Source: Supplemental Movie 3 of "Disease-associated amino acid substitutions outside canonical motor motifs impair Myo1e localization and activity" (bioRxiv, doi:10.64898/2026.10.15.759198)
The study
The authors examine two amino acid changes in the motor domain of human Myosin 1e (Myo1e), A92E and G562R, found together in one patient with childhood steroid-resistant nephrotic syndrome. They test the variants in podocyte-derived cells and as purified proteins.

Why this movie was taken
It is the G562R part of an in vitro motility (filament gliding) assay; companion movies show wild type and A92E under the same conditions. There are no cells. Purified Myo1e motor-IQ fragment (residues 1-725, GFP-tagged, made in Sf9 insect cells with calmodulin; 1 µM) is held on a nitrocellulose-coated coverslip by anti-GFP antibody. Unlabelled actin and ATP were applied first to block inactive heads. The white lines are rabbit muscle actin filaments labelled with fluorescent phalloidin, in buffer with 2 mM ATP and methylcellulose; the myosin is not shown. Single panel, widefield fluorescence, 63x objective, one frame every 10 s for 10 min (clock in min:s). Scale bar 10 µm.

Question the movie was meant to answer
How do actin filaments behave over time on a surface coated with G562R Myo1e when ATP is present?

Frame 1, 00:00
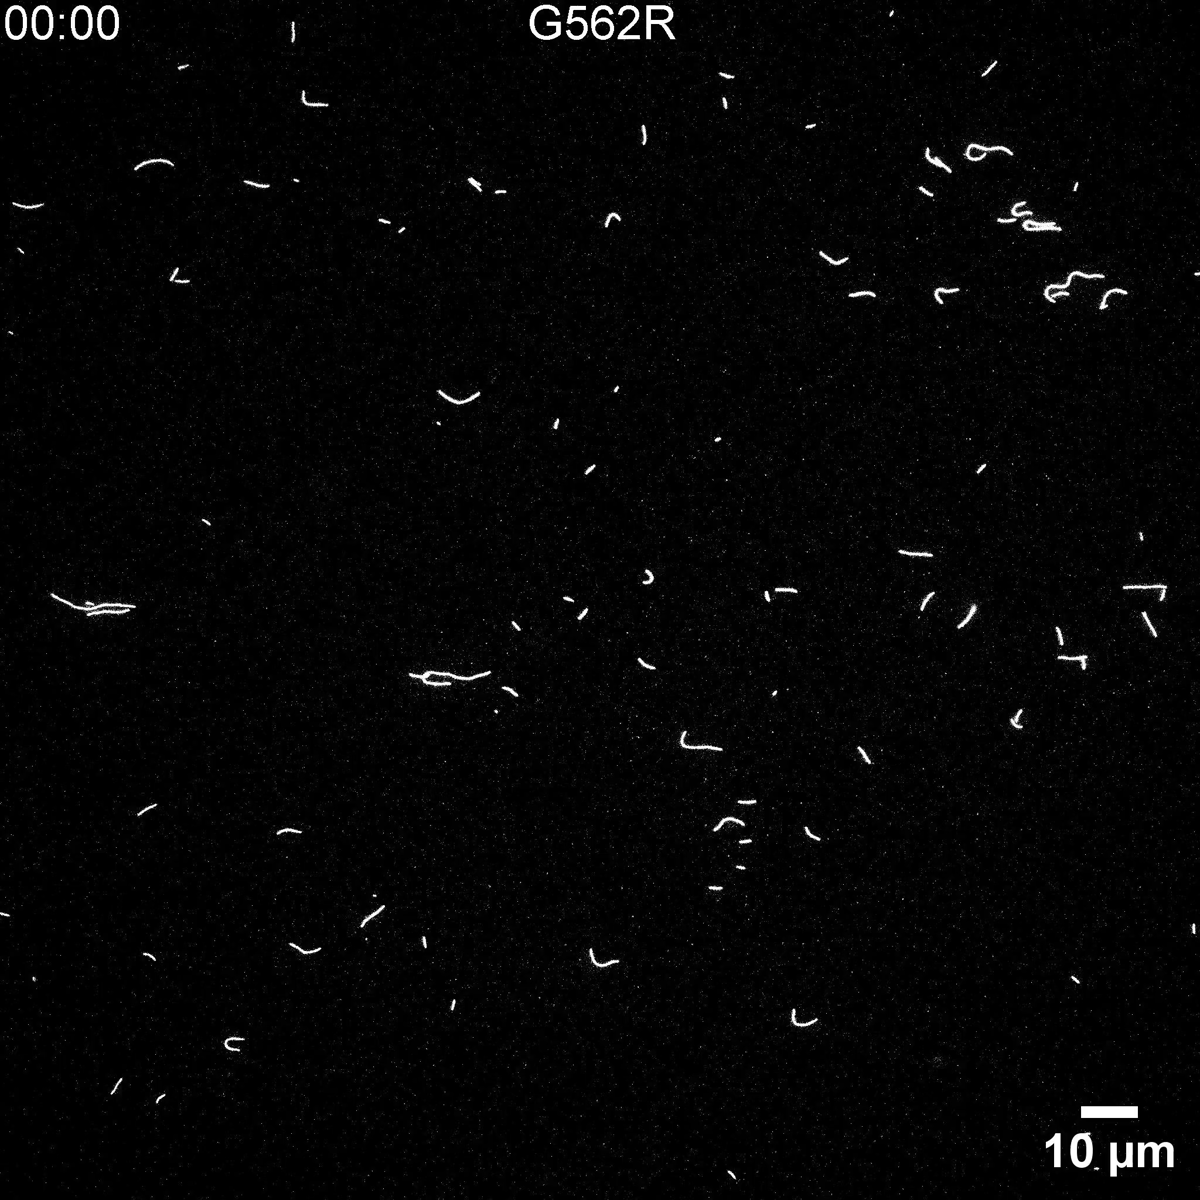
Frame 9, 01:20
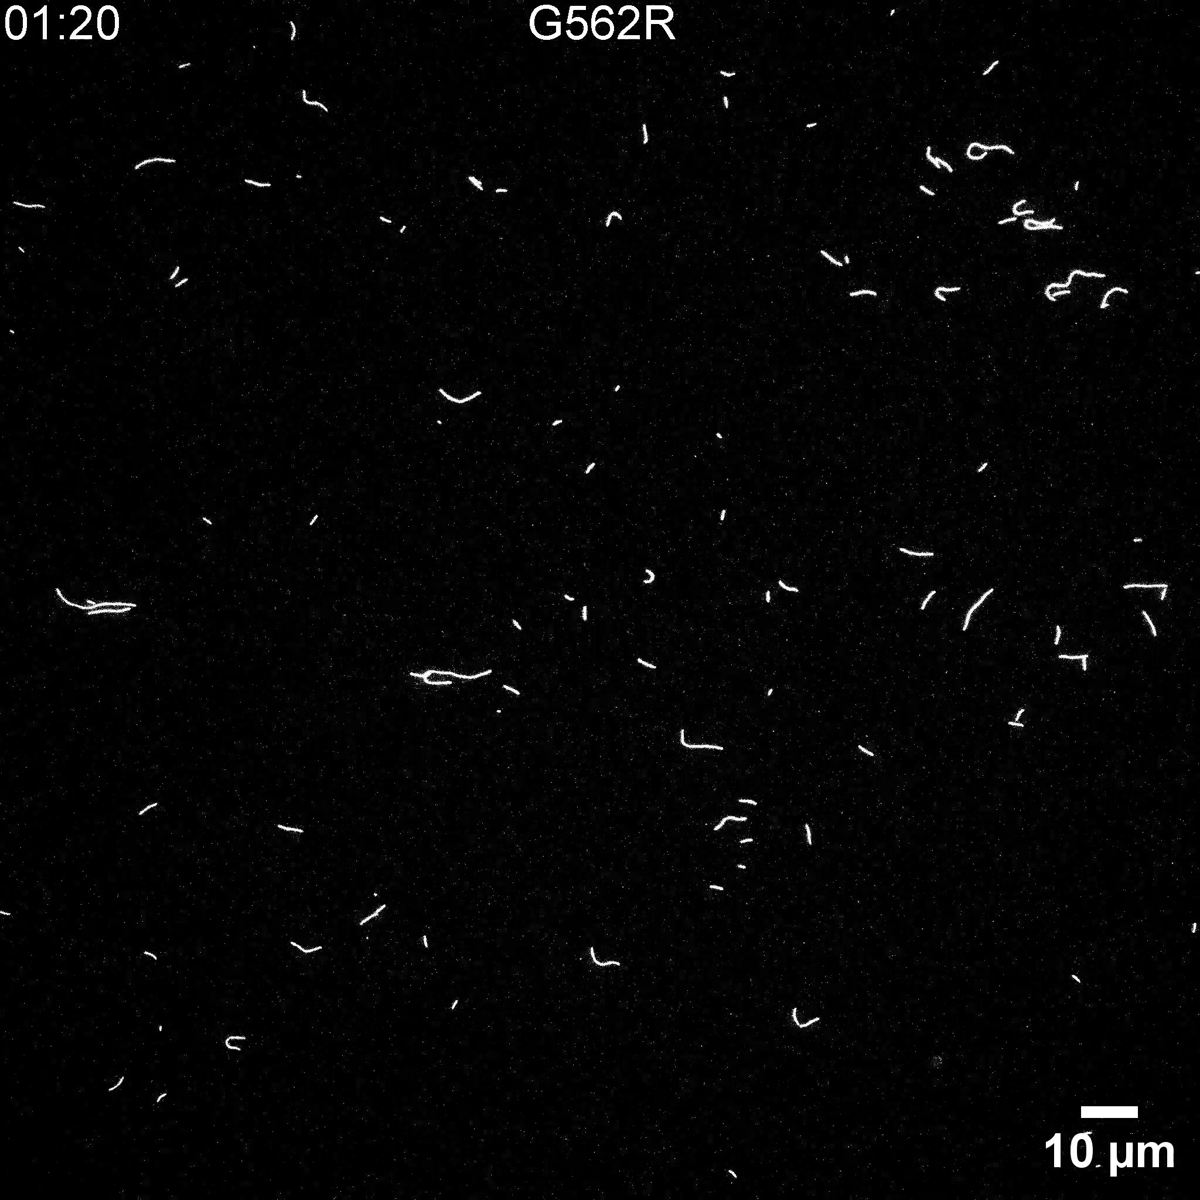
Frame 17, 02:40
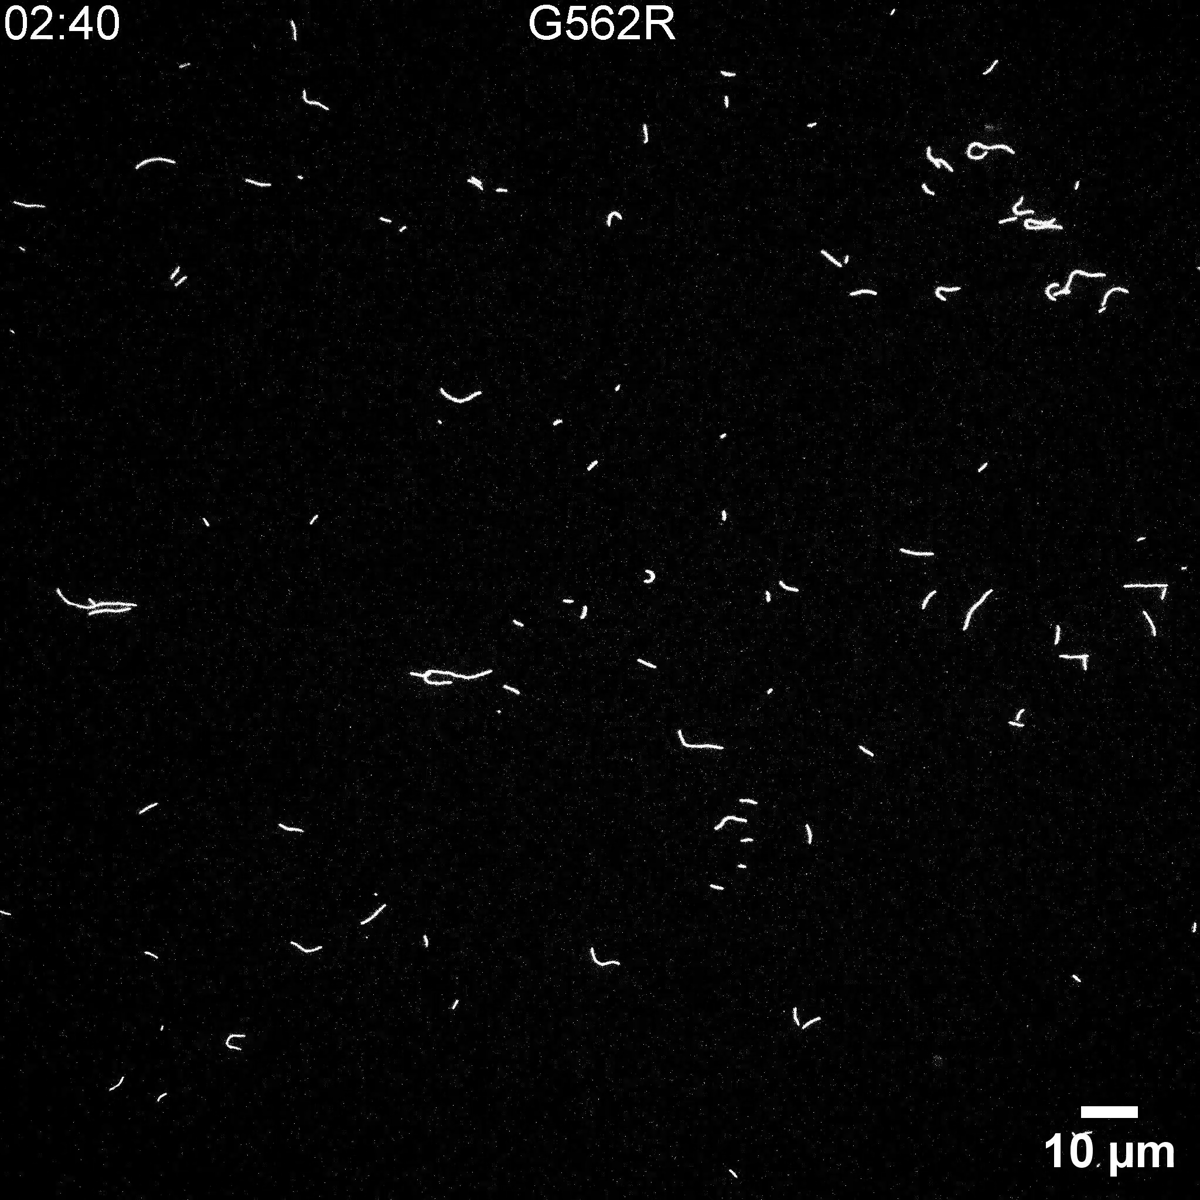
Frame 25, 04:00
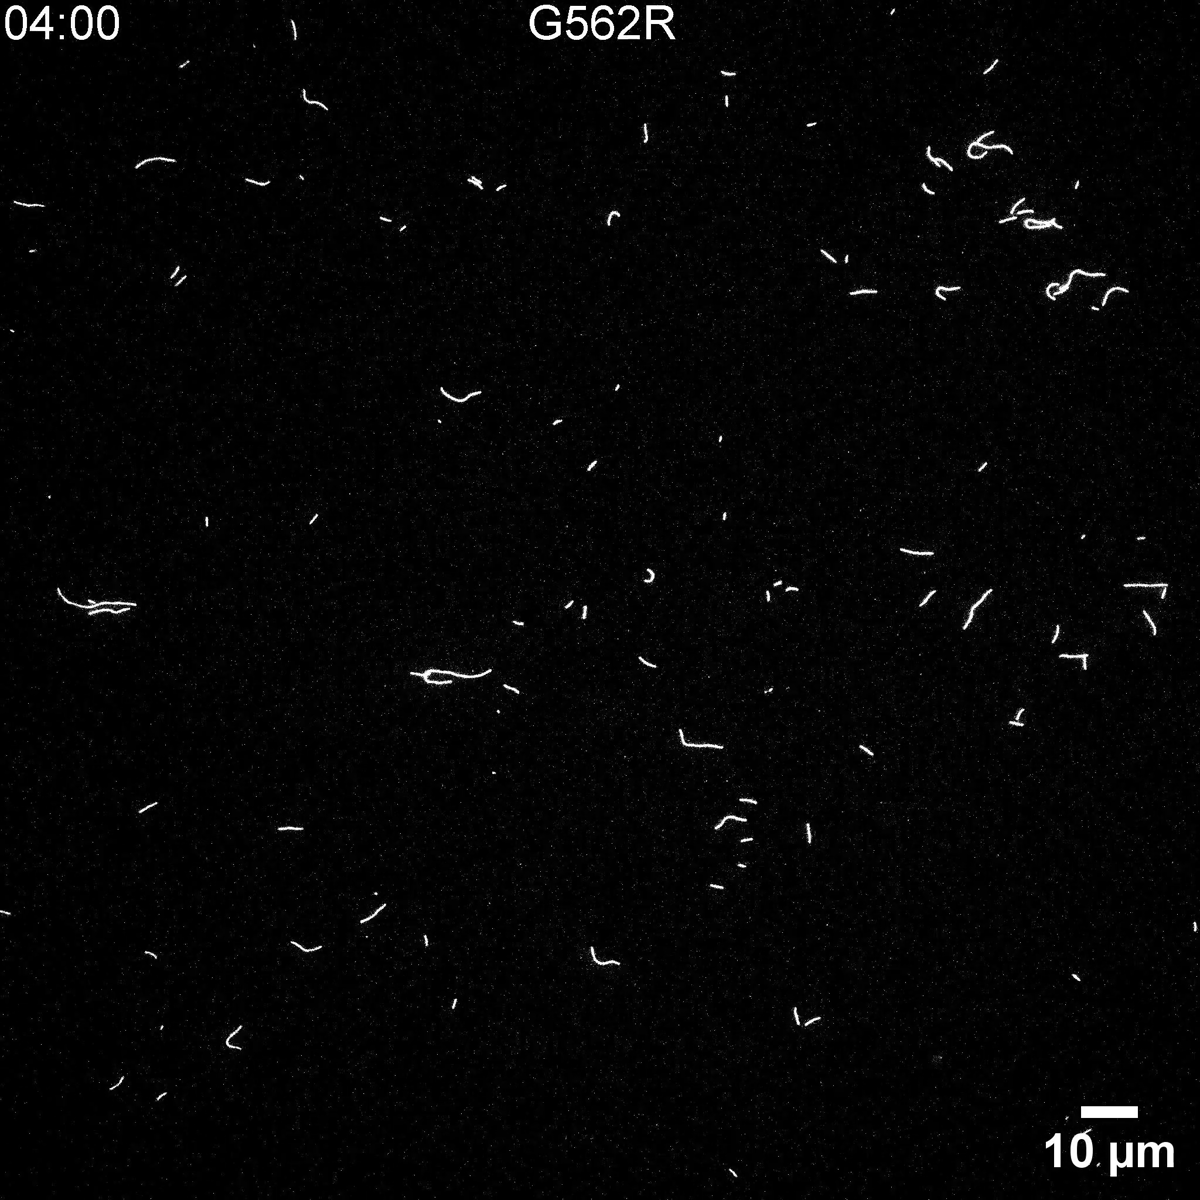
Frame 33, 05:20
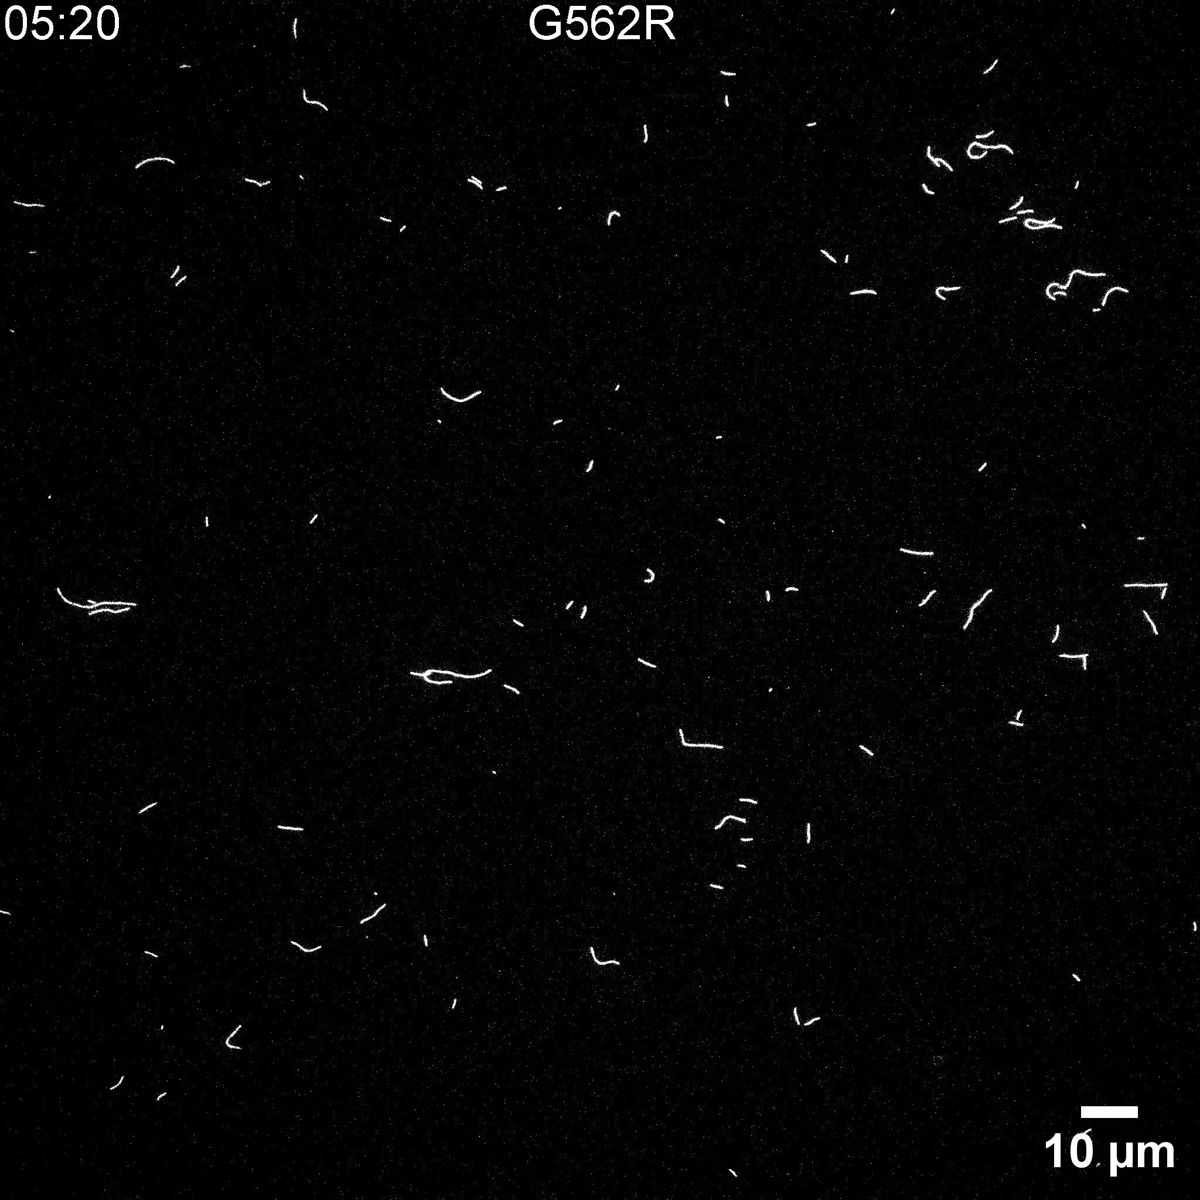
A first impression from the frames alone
Surface freedom depends on filament length: short pieces swivel, hop and detach, while long ones stay fixed. Seen: every sizeable displacement and every loss involves a short filament or fragment. Filaments longer than several micrometres keep their tracks for 600 s, though ends and bends can still rearrange. Established: a filament held at one point can pivot and one held at two cannot, so the length at which pivoting stops reports anchor spacing. Inference: anchors are roughly a few micrometres apart, so few strongly bound G562R heads engage actin at any time although 1 µM protein was loaded. The movie may therefore measure binding-site density as well as lost motility, which bears on whether G562R heads are misfolded, weak-binding or merely strokeless.

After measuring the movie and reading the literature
Short actin filaments mostly stay put too
On a surface coated with the disabled kidney-disease motor G562R, only two specks of actin were lost and at least half of the filaments 1 to 2.5 micrometres long stayed as fixed as longer ones, so this movie gives no clear filament length from which the distance between anchors could be read.

The controls that would settle the interpretation, a myosin-free surface, no ATP, several loadings and a GFP image, are not in this set. The claim that can be tested is narrower: does freedom to turn or leave fall with filament length in this field?

Only in part. Two of five specks below 0.6 µm disappear, and none of 74 filaments of at least 0.6 µm does. A 0.6 µm piece hops to a nearby site and stays in view. So loss is confined to the smallest objects, on a count of two, in a field that bleaches to 0.7 of its brightness.

Turning shows no clear length limit. Eleven of 29 filaments below 2.5 µm turned by more than 25°, against 8 of 45 longer ones (p=0.062). Below 4.5 µm there is no detectable dependence (p=0.31), and 14 of 26 filaments of 1-2.5 µm stay within 20° for ten minutes. Whole-filament angle favours short rods. A measure based on displacement from the starting outline reverses the trend at 0.35 µm (4/29 short, 16/34 long) and shows none at 0.7 µm, though it favours long ones. A 6 µm hook swings an arm and holds, and another long filament breaks. The first reader allowed for moving ends and bends, but not for most short filaments being fixed.

How short filaments turn also speaks against a single static pivot. In 8 of 11 movers the longest hold exceeds what the same steps give when shuffled in time; in 9 of 11 it exceeds matched diffusion. Three do not beat the shuffle, and three are loose within their holds. I infer contacts that release and re-form. A static random-contact model gives about 1.2 µm, and 3 µm fits worse, but its assumptions fail here, so it gives an order of magnitude only. Sparse contacts remain possible; the proposed spacing of a few micrometres is not supported.

Neither companion movie is a clean control, since both glide. Whether G562R heads make the contacts is untested. Misfolding is better addressed by the paper's own WT-like melting and roughly tenfold lower ATPase.

The source paper leaves this movie unquantified. That anchoring depends on the number of myosins a filament can reach is in print, as is a non-motile mutant holding actin in ATP. What is left is a description of step-and-hold turning in one field: an ordinary result of low interest.

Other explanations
1. Geometry and detection make the apparent length trend: angle is sensitive in short rods, and dim specks fade as the field bleaches. For: the leverage-free measure reverses the trend, displaced length rises with length (rho +0.51), several first-pass losses were noise. Against: many turns of short rods are plain by eye. 0.2 as the main account; it can also add to the best explanation.
2. Static single anchors a few µm apart with free pivoting (first reader). For: some short pieces turn >90°; 11/29 against 8/45. Against: 14/26 still at 1-2.5 µm, step and hold in 8/11, 3 µm fits worse. 0.1.
3. Slow residual power strokes (ATPase about 0.1 per s). For: stepwise moves. Against: no directed run noticed, though not tested formally. 0.05.
Remaining 0.05: other, such as two-dimensional confinement by methylcellulose.
Separate question, what the contacts are: G562R heads, or nitrocellulose, antibody, BSA or blocking actin. WT gliding shows the shared surface is not generally sticky to moving filaments, but motors could overcome weak sticking. Cannot be told here.

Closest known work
Nearest opened: PMC4995457 (passages). Same: the number of myosins available to a filament scales with its length and surface density, and a minimum number is needed to keep it anchored; filaments also break. Differs: active muscle HMM, gliding filaments, no pivoting of held ones.
PMC5524339 (passages): non-motile myosin II mutant G680V stays on actin for long times in ATP, anchors parts of filaments and stops gliding; filaments with too few sites diffuse away. Same: an immotile mutant can hold actin in ATP. Differs: mixed with active HMM; no length-against-turning measurement in the passages read.
PMC6494787 (passages): blocking actin and dead heads; at low motor density shorter filaments should be slower. Same principle; motile HMM.
PMC9929473 (passages): methylcellulose gliding assay; no swivel test found. PMC13738512 is the source preprint (not opened under that id).
Left as new: only the description of step-and-hold turning (8 of 11 short movers) on this particular mutant surface. From memory, a lead only: classic low-density landing assays with filaments swivelling about one motor.

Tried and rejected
Skeleton-only length (too short for rods). First-pass loss count (background specks and one out-of-focus spot). End overlap against length in G562R: rho 0.08, p=0.45. Settling with time: p=0.12. A92E angles: crowded field and failed displacement medians (NaN), so given little weight. Leverage-free displacement: reverses the trend at 0.35 µm, none at 0.7 µm. Still-rod jitter was taken from rods chosen for small range, so it is only a rough noise floor. Frame 43 has a raised mean (5.86 against 3.6), a one-frame brightness artefact.

